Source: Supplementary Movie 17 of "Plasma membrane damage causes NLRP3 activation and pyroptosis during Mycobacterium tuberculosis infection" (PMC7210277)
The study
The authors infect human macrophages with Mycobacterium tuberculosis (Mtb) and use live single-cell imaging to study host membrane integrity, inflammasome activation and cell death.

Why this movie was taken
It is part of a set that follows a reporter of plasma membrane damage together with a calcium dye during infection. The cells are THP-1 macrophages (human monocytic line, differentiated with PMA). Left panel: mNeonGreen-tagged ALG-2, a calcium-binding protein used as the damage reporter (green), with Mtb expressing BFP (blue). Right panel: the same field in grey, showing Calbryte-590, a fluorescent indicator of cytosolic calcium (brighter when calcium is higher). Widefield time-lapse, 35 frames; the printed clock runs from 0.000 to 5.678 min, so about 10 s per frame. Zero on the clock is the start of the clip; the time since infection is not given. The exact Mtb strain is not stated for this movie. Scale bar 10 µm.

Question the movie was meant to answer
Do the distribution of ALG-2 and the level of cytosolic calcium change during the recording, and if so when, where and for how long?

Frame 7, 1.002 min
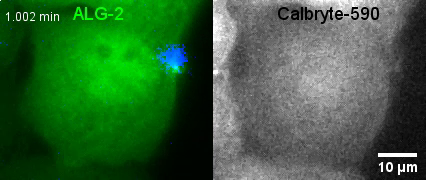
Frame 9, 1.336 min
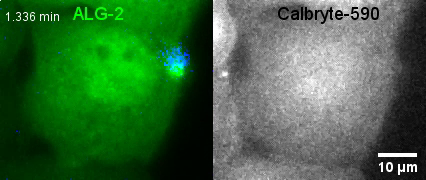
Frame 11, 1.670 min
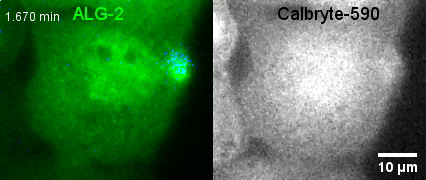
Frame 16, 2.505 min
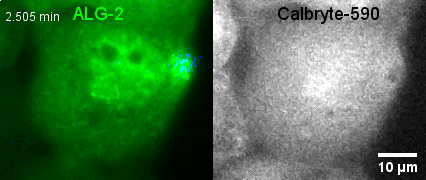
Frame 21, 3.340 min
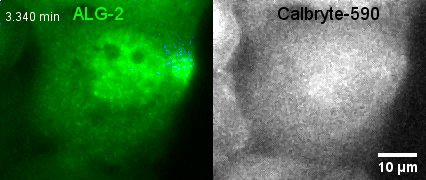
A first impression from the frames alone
The ALG-2 patch shows hysteresis: at similar calcium it is tiny on the way up and large on the way down. Seen in frames: at onset (frame 7), with calcium about a third above rest, the patch is under 2 µm across. At the end (frames 33-35), with calcium again about 1.3-1.4 times rest, it still covers about 15-16 µm². It also keeps enlarging after the main calcium peak and is largest near 4.3-4.8 min. Inference: the patch is not a direct readout of bulk calcium. It may integrate past injury through long-lived ALG-2-ALIX-ESCRT assemblies, through newly exposed or phagosomal membrane, or through a calcium microdomain the dye cannot resolve. If so, a reporter patch marks where damage has occurred and not whether a leak is open now.

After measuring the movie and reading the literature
Wound marker lags the cell's calcium signal
In one filmed macrophage (1 of 1 event), the ALG-2 patch at a membrane wound next to tuberculosis bacteria rose and fell later than the cell-wide calcium signal, so at the same calcium level it was small early and large late; why is untested.

The tests that would settle the cause (chelation, FRAP, ALIX/CHMP4B labels, a membrane calcium sensor, a thickness marker) cannot be run here, and the loop itself rests on 1 event in 1 cell. None of the 5 other movies opened has both signals.

A macrophage touched by Mtb lets in calcium, and ALG-2 gathers where the bacteria sit. The first reader saw a patch tiny while calcium rises and large while it falls. That is in the pixels. At a bulk Calbryte ratio of 1.21 the patch covers 1.8 µm² rising (frame 7) and 26.7 µm² falling (frame 33); it peaks at frame 29, after the main calcium peak at frame 13. All five thresholds show it. Clipping and the moving edge make areas approximate.

The suggested meaning is half right. The patch is not an instantaneous readout of bulk calcium. Yet it need not remember old injury: its bright core shrinks as calcium falls. A reversible binder driven by the measured calcium fits with a time constant near 0.7 min (R2 0.98) and, in its better form, predicts the final fall from earlier frames (0.65 versus 0.67). A lag of that size draws this loop. In Movie 16 a patch also fades and re-forms.

Several measurements go against so simple a view. A linear-input model underpredicts the late patch, and adding an irreversible pool improves the fit at 3 of 3 thresholds. Patches fade more slowly in Movie 16 and much more slowly in silica Movie 21, so 0.7 min is no general constant. At frames 33-34 remote ALG-2 puncta have dropped to 0.40-0.66 of plateau while the patch is at 0.77-0.93; in Movie 21 they end near 20% with the patch at 74%. The wound may keep high calcium or hold ALG-2 in repair assemblies. Against that, the puncta rebound at frame 35 and their fitted time constant overlaps the patch's.

The source paper does not plot ALG-2 against calcium, but Fig. 6d shows this cell at '+6 min' with a bright patch and calcium nearly at rest, so persistence is already pictured. Its labels span longer than the clip, a caution on absolute times. The nearest paper opened, PMC6491720, already shows ALG-2 accumulating at and clearing from laser wounds; what remains new is a same-cell comparison with calcium, for one event.

Verdict: a real loop, most likely a kinetic lag (about 50%), with lasting local calcium or retained repair protein not excluded. In this event, a large late patch did not mean high bulk calcium; whether the membrane was still leaking is unknown.

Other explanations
(1) Calcium stays high at the wound, microdomain or continuing leak (about 25%). For: remote puncta at 0.40-0.66 of plateau at frames 33-34, patch (thresholds 180-240) 0.77-0.93; Calbryte at the patch still 2.2x rest; slow fading in Movies 16 and 21. Against: the local Calbryte excess is confounded by the moving edge.
(2) Long-lived ALG-2-ALIX-ESCRT assemblies or exposed membrane (about 18%). For: the irreversible pool improves the fit at 3 of 3 thresholds; in silica Movie 21 remote puncta end near 20% of peak with patch intensity at 74%. Against: the patch core shrinks within tens of seconds of the calcium fall; Movie 16 patch reverses; no repair-protein label.
(3) Thickness, focus or display clipping (about 5%; remainder other). For: edge moves, blue fades, patch clipped, no thickness correction. Against: about 15-fold difference at equal calcium, 5 of 5 thresholds show the loop, discrete object at frame 7.
Rivals 1 and 2 cannot be separated from the lag account with one event ending before calcium reaches rest.

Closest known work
Nearest opened: PMC6491720 (passages): laser wounds in tumour cells; ALG-2-GFP accumulates, clears in controls, stays diffusely around the wound without annexin A7. Left as new: the same-cell calcium trace against ALG-2 at a bacterial wound, for 1 event.
PMC7210277 (source, passages and Fig. 6): same cell; persistence visible in 6d, not quantified against calcium.
PMC8755444 (passages): candidalysin gives short calcium transients and ALG-2/ALIX/ESCRT-III bleb shedding; no ALG-2 versus calcium loop in passages read.
PMC9436306 (passages): ALG-2 binds acidic membrane in a calcium-dependent way; off-rate not found.
PMC13104859 (passages): ANXA11/sorcin, then ALIX, then CHMP4B at lesions.
PMC13762749 (abstract only): transient ESCRT-III at small and persistent at large wounds in C. elegans.
PMC4333728, a remembered lead to the 2014 ESCRT repair paper, is not in the open collection; its kinetics could not be checked, so novelty is uncertain.

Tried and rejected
First loop plot and fit used wrong columns; discarded, redone. Repeated frames and background drift: none. Blue overlay hiding green: green inside the bacterial blue is slightly lower before recruitment (88.8 versus 109.7 at frame 6), so early area may be mildly underestimated; too small for the loop. Instantaneous dependence on calcium: poorer fit. Pure integration without loss: long constants fit far worse (threshold 200, error 2.04 at 8 min versus 0.086 at 0.6 min). Movies 14 and 19: viewed only; both cells lose cytosolic ALG-2 later while patches stay on bacteria, which looks like death, so not used. Movie 18 was viewed, its calcium not measured. In Movie 21 the remote-puncta rise is about 1 min later than the patch and the remote mean does not fall, so remote signal is an imperfect calcium proxy.

